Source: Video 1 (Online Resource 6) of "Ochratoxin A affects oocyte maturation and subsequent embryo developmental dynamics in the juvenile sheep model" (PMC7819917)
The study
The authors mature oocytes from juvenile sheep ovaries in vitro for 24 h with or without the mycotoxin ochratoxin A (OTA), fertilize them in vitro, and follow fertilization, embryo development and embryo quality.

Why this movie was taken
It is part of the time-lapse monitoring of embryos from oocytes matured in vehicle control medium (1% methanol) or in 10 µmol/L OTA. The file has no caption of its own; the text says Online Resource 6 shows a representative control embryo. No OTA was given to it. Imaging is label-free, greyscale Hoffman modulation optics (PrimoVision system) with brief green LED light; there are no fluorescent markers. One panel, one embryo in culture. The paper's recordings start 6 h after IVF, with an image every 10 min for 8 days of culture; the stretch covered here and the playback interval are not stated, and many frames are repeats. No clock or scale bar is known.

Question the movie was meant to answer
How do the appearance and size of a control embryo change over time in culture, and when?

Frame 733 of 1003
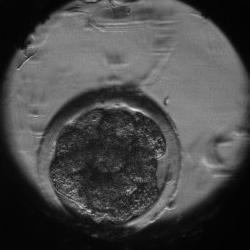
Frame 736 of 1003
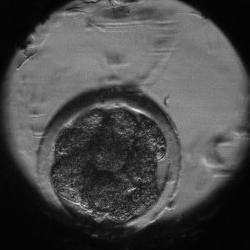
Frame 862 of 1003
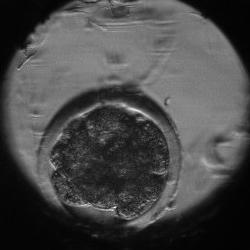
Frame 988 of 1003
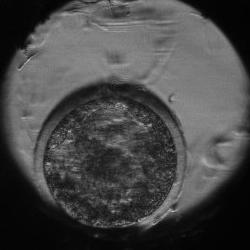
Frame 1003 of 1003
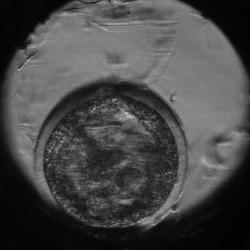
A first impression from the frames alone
Refilling seems to get faster from cycle to cycle. Seen, from the event frames in the notes: recovery takes roughly 45–50 frames after the 862 loss (to about 909), about 30 after 923 (to 953), about 20 after 971 (to 991), and only about 8 after 995, when the embryo is nearly back at its peak width by 1003. Inferred: pumping capacity or resealing speed increases as the trophectoderm matures, or the later collapses lose a smaller share of the fluid. The last collapse starts from a larger volume, so the rate of fluid gain may have risen more than the frame counts suggest. The frame interval is uncertain and images may be repeated, so this is a hypothesis.

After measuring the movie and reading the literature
Blastocyst refills faster, about twofold not sixfold
A sheep blastocyst that repeatedly shrinks and refills does take up fluid faster in later refills, about twofold, but the much larger speed-up suggested by recovery times comes mostly from interrupted early refills, an omitted collapse and an unfinished last one.

A blastocyst grows by pumping fluid into its cavity; when its outer layer leaks it shrinks and must refill. The first reader saw a control sheep embryo recover in about 47, 30, 20 and then 8 frames and proposed better pumping or sealing.

Against that series: the first interval holds several shrinkages, the second holds another contraction and a stall, the loss at 955 was left out, and the last refill is unfinished when the movie ends. Frames from each low to the same width, 127.5 pixels, are 14, 22, 8 and 12. The clock is not at fault: decoded frames are never identical, and Fig. 6's times, matched by eye, fit ten minutes per frame.

A smaller speed-up remains. Counting only steps in which the embryo is widening, volume gain rises in order in 5 of 5 successive refills, from 0.015 to 0.032 per frame, about twofold. This is fragile. With pauses included, or within one fixed size band, the trend over five refills is not significant (p=0.19); over 40 single steps p=0.09. Two earlier, wrinkled refills break the order. Volume is width cubed, which understates early filling while gaps beneath the zona close.

The only other movie, an embryo from an OTA-exposed oocyte, gives a mixed answer. Read by eye, the volume gained per frame just after collapse rises over 7 of 7 refills measured, 0.060 to 0.139, with a near tie between two. With reading error allowed for, the late-to-early ratio is 1.3-2.5. But its diameter gain and gain per area peak at the fifth refill and fall, and its recovery times do not shorten, 6 to 14 frames and one interrupted 24, because its collapses are deeper. 

My reading, about 65% likely: filling does get faster, roughly twofold, and the rest of the apparent shortening comes from comparing unlike intervals. That is seen in one control and one treated embryo. The cause is untested: more pumping cells, a tighter wall or simply more surface would look alike here.

The source paper reports contractions and shows one recovery in Fig. 6, but no refill rates in the passages read; Fig. 5 and Online Resources 4 and 5 are stills. The nearest paper opened, PMC11247853, times human recovery after collapse; a within-embryo trend over successive refills was not seen in its passages. As a side point, large losses here are 21-33% by width cubed, above the 10% given for controls, although width falls only 8-13%.

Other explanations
1. Pumping rises with trophectoderm cell number or maturity. For: rising-step rate up twofold, also as width per frame. Against: gain per area in the OTA embryo falls after 1075. Untested directly. About 35%.

2. Better sealing, less leak during refilling. For: the re-contractions at 899, 907, 927 and the stall are early. Against: the 955 refill was cut off at 969. About 35%; can coexist with 1.

3. Larger surface only. For: the later OTA refills start from or reach larger sizes. Against: control width per frame also rises 0.92 to 1.67, and control rate does not follow width once time is held constant (partial -0.03, p=0.86). About 25% as the main cause.

4. No true speed-up: selection of rising steps, few refills, one embryo. For: p=0.09-0.19 in the less selective tests. About 30%.

5. Smaller collapses later. Control losses 33, 31, 27, 21-25%: contributes to the short last recovery. The OTA embryo mostly goes the other way.

6. Shape and zona: width stalls near 121 px while a top gap closes at x100-115, so width cubed understates early filling. This would inflate the speed-up; 907 and 927 refills are affected most. About 35% as a contributor.

7. Repeated frames or a changed playback interval: not supported. Under 5%.

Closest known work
Nearest: PMC11247853 (passages opened), human blastocysts, automatic shrinkage and recovery duration of each collapse at 10 min imaging; gives first-collapse values (25% shrinkage, 1.0 h recovery after tB) and notes most re-expand within 3 h. Same event and measure. What is left: the trend of filling rate across successive refills within one embryo, in sheep; not seen in the passages read. 

PMC6334947 (passages opened): in thawed human blastocysts early expansion rate correlates with trophectoderm cell number; supports rival 1 between embryos, not within one. 

PMC8933899 (passages opened): human blastocoel expansion rate, calculated independently of collapses. 

PMC5383253 (passages opened): mouse collapse and inner cell mass, no refill rates in the passages read. 

Listing only, not opened: PMC6993169, PMC6993166, PMC9007056. Mouse cavity-pressure work is remembered but was not returned by the searches, so untested.

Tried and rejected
My first draft said uninterrupted filling rose only about 1.5-fold; it left out the slow uninterrupted 911-921 stretch (0.009), and a fixed rule over all refills gave about twofold, so the reading was changed. First contour tracing followed the outer zona and a circle fit was noisy in crenated frames; both discarded. The detector failed on the pale OTA embryo, so it was timed by zona width and top position (width tracking fails after about 1055) and sized by eye. Automatic control zona diameter was erratic at 989-1003 and not used.

